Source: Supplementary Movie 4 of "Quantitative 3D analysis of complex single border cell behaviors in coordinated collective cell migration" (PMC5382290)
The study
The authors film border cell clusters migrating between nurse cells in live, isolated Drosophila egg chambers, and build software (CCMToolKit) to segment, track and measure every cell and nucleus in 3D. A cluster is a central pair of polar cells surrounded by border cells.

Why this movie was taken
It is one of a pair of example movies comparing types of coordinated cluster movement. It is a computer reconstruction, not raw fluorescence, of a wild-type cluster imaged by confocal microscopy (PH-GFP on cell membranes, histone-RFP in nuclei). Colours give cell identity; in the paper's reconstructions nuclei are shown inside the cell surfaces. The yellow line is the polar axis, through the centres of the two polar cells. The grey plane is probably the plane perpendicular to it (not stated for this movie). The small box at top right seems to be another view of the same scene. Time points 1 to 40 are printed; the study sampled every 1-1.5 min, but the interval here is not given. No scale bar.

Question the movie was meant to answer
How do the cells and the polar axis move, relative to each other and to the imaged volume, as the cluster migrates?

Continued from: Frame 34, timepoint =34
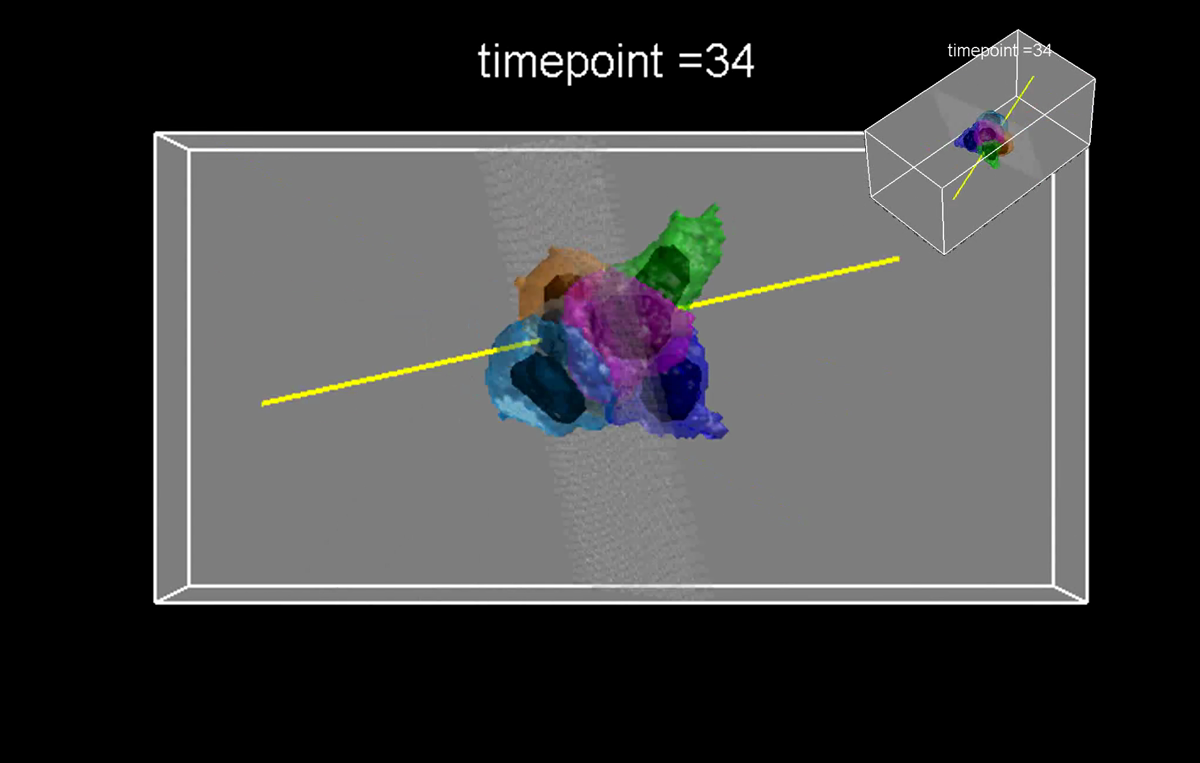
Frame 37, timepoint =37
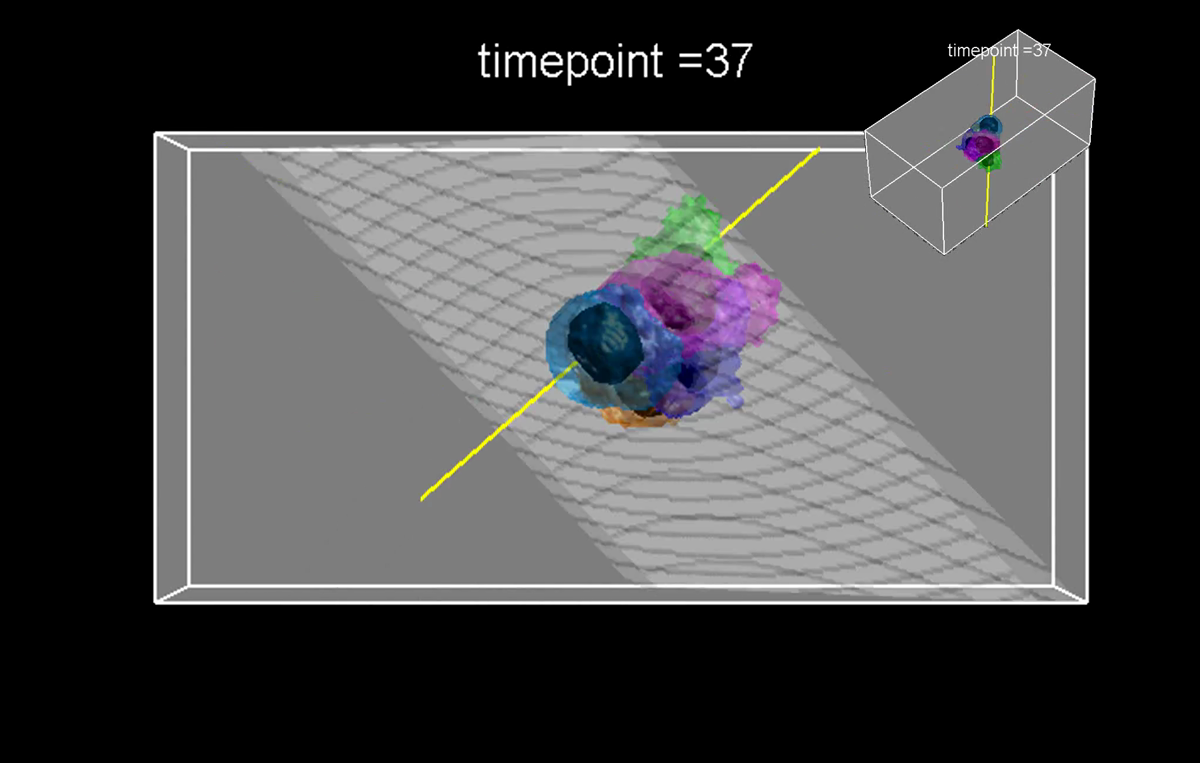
The cluster advances by about a quarter of its width while its border cells roll and change leaders again. The lower-front cell's protrusion lengthens by timepoint 35, then collapses into a ragged margin by 36. The facing cell pushes out a point at 36 that becomes a broad lobe at the very front by 37, probably through a fresh burst of Rac activity. The former leader's front edge stops advancing, so the facing cell overtakes it. The rear margin moves steadily frontward, so protrusions alternate while travel continues.

The rear cell rises on the near side as the upper cell sinks behind the group, its edge reappearing underneath between timepoints 35 and 36. This is faster than its neighbours move and suggests rolling plus sliding along the hidden face, though it could partly be a segmentation jump.

The polar axis tilts front-up by almost 30 degrees, somewhat more than half of it at timepoint 37, and gains depth tilt, its rear end coming nearer to us. That rear end stays next to the rear cell's nucleus throughout, so the polar pair keeps its place relative to this neighbour and the step does not require it to turn on its own.

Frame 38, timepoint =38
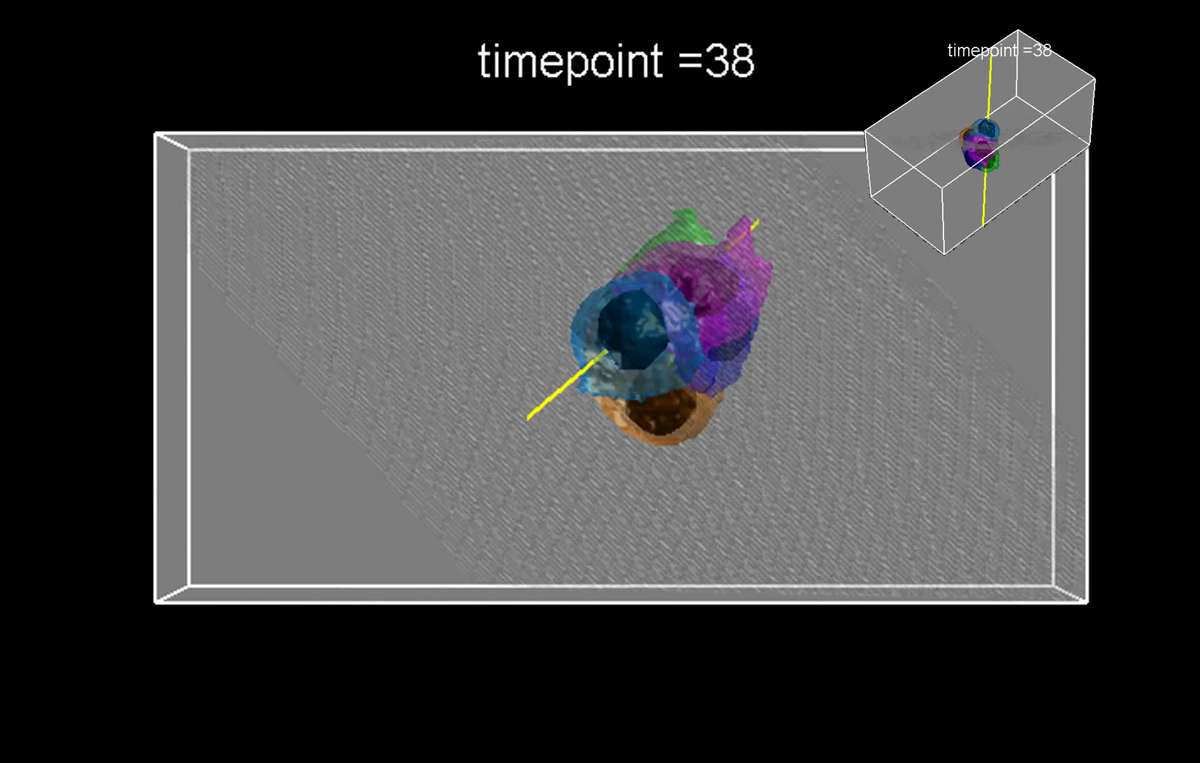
The cluster's cell bodies catch up with the front: border-cell nuclei and the rear margin move frontward by about an eighth of the group's width, while the foremost edge slips slightly back. The facing cell's broad lobe is drawn in as its nucleus advances, fitting grip, pull and contraction, and a narrow point now rises from its upper front edge, possibly its next protrusion. The lower-front cell loses its knobs and the former leader shrinks further behind its neighbours, so the group compacts.

The roll also continues. The upper cell emerges from underneath with its whole lower nucleus exposed, which makes its reappearance at timepoint 36 more likely real movement than a segmentation jump.

The polar axis keeps its apparent slope but shortens by about a third as its near, rearward end swings toward us, a real turn of only about 10 to 15 degrees. That end still lies beside the rear cell's nucleus, so core and jacket turn together here.

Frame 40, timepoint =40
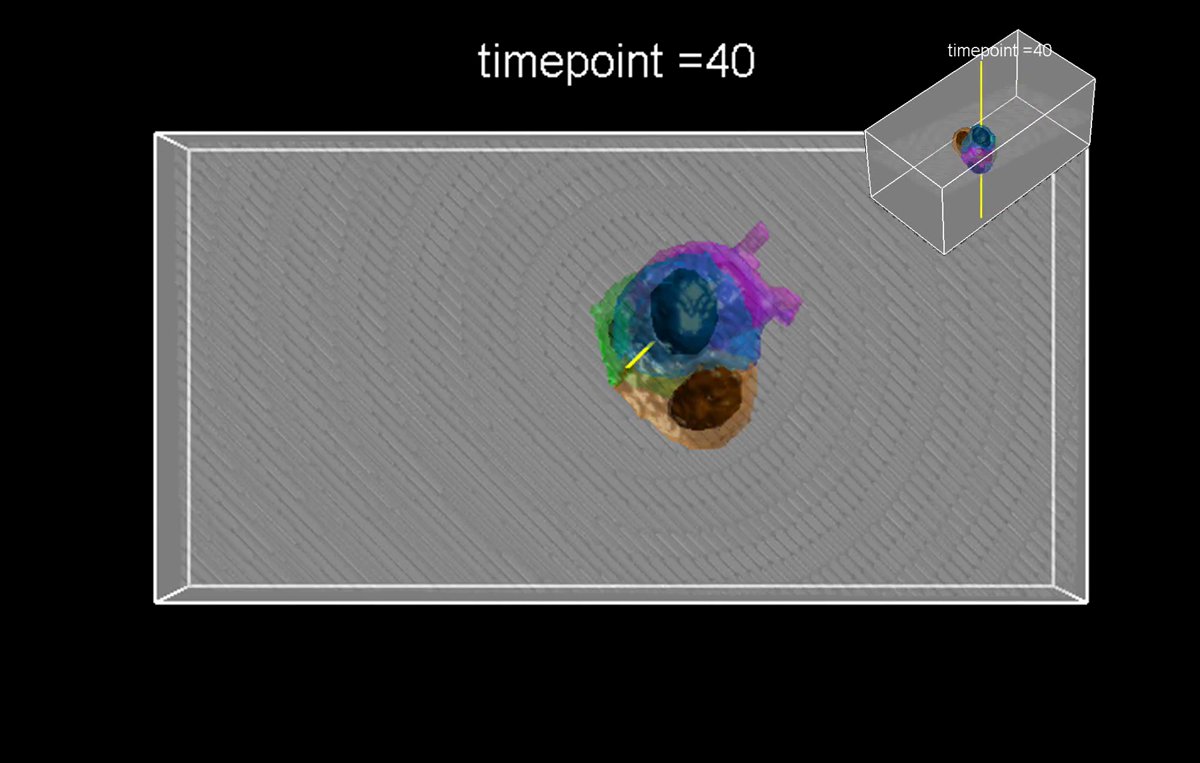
The cluster tumbles so that its near side moves frontward, which is a change from the roll about its route. The nuclei of the rear and upper cells both move frontward by roughly a quarter of the group's width, the nearer cell covering the front cell's nucleus and the lower-front cell. The former leader, at the top and far side, reappears along the rear. The rear margin gains only about a tenth of a width, so much of this motion is turning, with a small real advance.

The polar axis steepens at timepoint 39, then swings almost into the line of sight by 40. The tumble would carry its near, rearward end that way, so net coupling fits, but the steepening suggests an additional wobble of the core.

The front cell's narrow point proves to be a protrusion: it lengthens at 39 and slims by 40, while a second knob grows ahead, probably Rac-driven. Over the movie, the group travels by turns at leading, and its polar pair turns mostly with the border cells, one end of the axis staying on the side of the same cell from timepoint 3 onward, with brief slips between them.

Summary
Border cells crawl over nurse cells using Rac-driven protrusions and carry two non-motile polar cells at their centre; E-cadherin is known to provide both the grip and the cohesion. This cluster is the study's rotating example. The group stayed joined throughout and first turned almost in place. From timepoints 1 to 14 border cells and polar pair rolled together about the route, and rear extensions came and went, with no clear advance. Between timepoints 14 and 18 a front cell's pointed extension lengthened then shortened, and the cell bodies and rear margin followed: the first clear step. By timepoint 20 the polar axis had made about one full revolution since timepoint 3. The rolling gave way to a tumble across the route at timepoints 22-23, and a long rear knob was lost by 26. The group then advanced more steadily to timepoint 40, with its cells protruding in turn and losing the lead. Net travel was about 1.3 to 1.4 cluster widths, all after timepoint 14. Grip, pull and contraction are inferred from shape; no force or Rac signal was recorded.

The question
The movie largely answers it. The cluster moves along the imaged volume while it rotates, and the polar axis keeps turning: tilted in depth at timepoint 1, oblique at 10, near the line of sight at 19, along the route by 31, and near the line of sight again at 40. Combining the main and small views gives a real turn averaging about 20 degrees per timepoint. Many apparently abrupt swings, such as at 4, 19 and 20, are projections of turns of about 20 to 35 degrees. In the paired running cluster the axis turns about half as much per timepoint and stays mostly within 45 degrees of its starting direction, while that cluster advances from early on. Here the axis turns in the same sense as the border cells, and from timepoint 3 one end stays on the side of the same cell, usually within about 60 degrees of its nucleus. Core and jacket therefore turn mostly together, with short slips, for example at 3, 18 and 26. Speeds remain unknown because neither scale nor interval is given, and angles are good only to roughly 10 to 15 degrees.

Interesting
1. Turning preceded travel. Rolling was strong through timepoint 14 without advance, yet later coexisted with it. Traction may have been poorly aligned, or the rear still held. In other work, losing front-biased protrusions makes border cell clusters tumble and slow down (PMC8129793), which fits poor alignment, but this cluster is wild type. I am confident of the sequence, not the cause. Laser-cutting rear extensions, or photoactivating Rac in a front cell, would test whether either starts advance.

2. The core turned with its jacket. The polar pair made a full revolution while its axis kept roughly the same neighbours, as expected if adhesion carries it round. The brief slips may be real pivoting or errors in locating two close centres. I am fairly confident of the coupling, much less of the slips. Separately labelled polar cells, imaged faster with E-cadherin reduced only in them, should reveal whether slippage increases.

3. Leadership was temporary. The rear cell of timepoint 19 carried the foremost protrusions by 37-40, while the front cell of 19 lost the lead. Position may therefore determine protrusion more than fixed cell identity. I am fairly confident of the exchange. A Rac FRET sensor could show whether activity rises before or after a cell reaches the front.

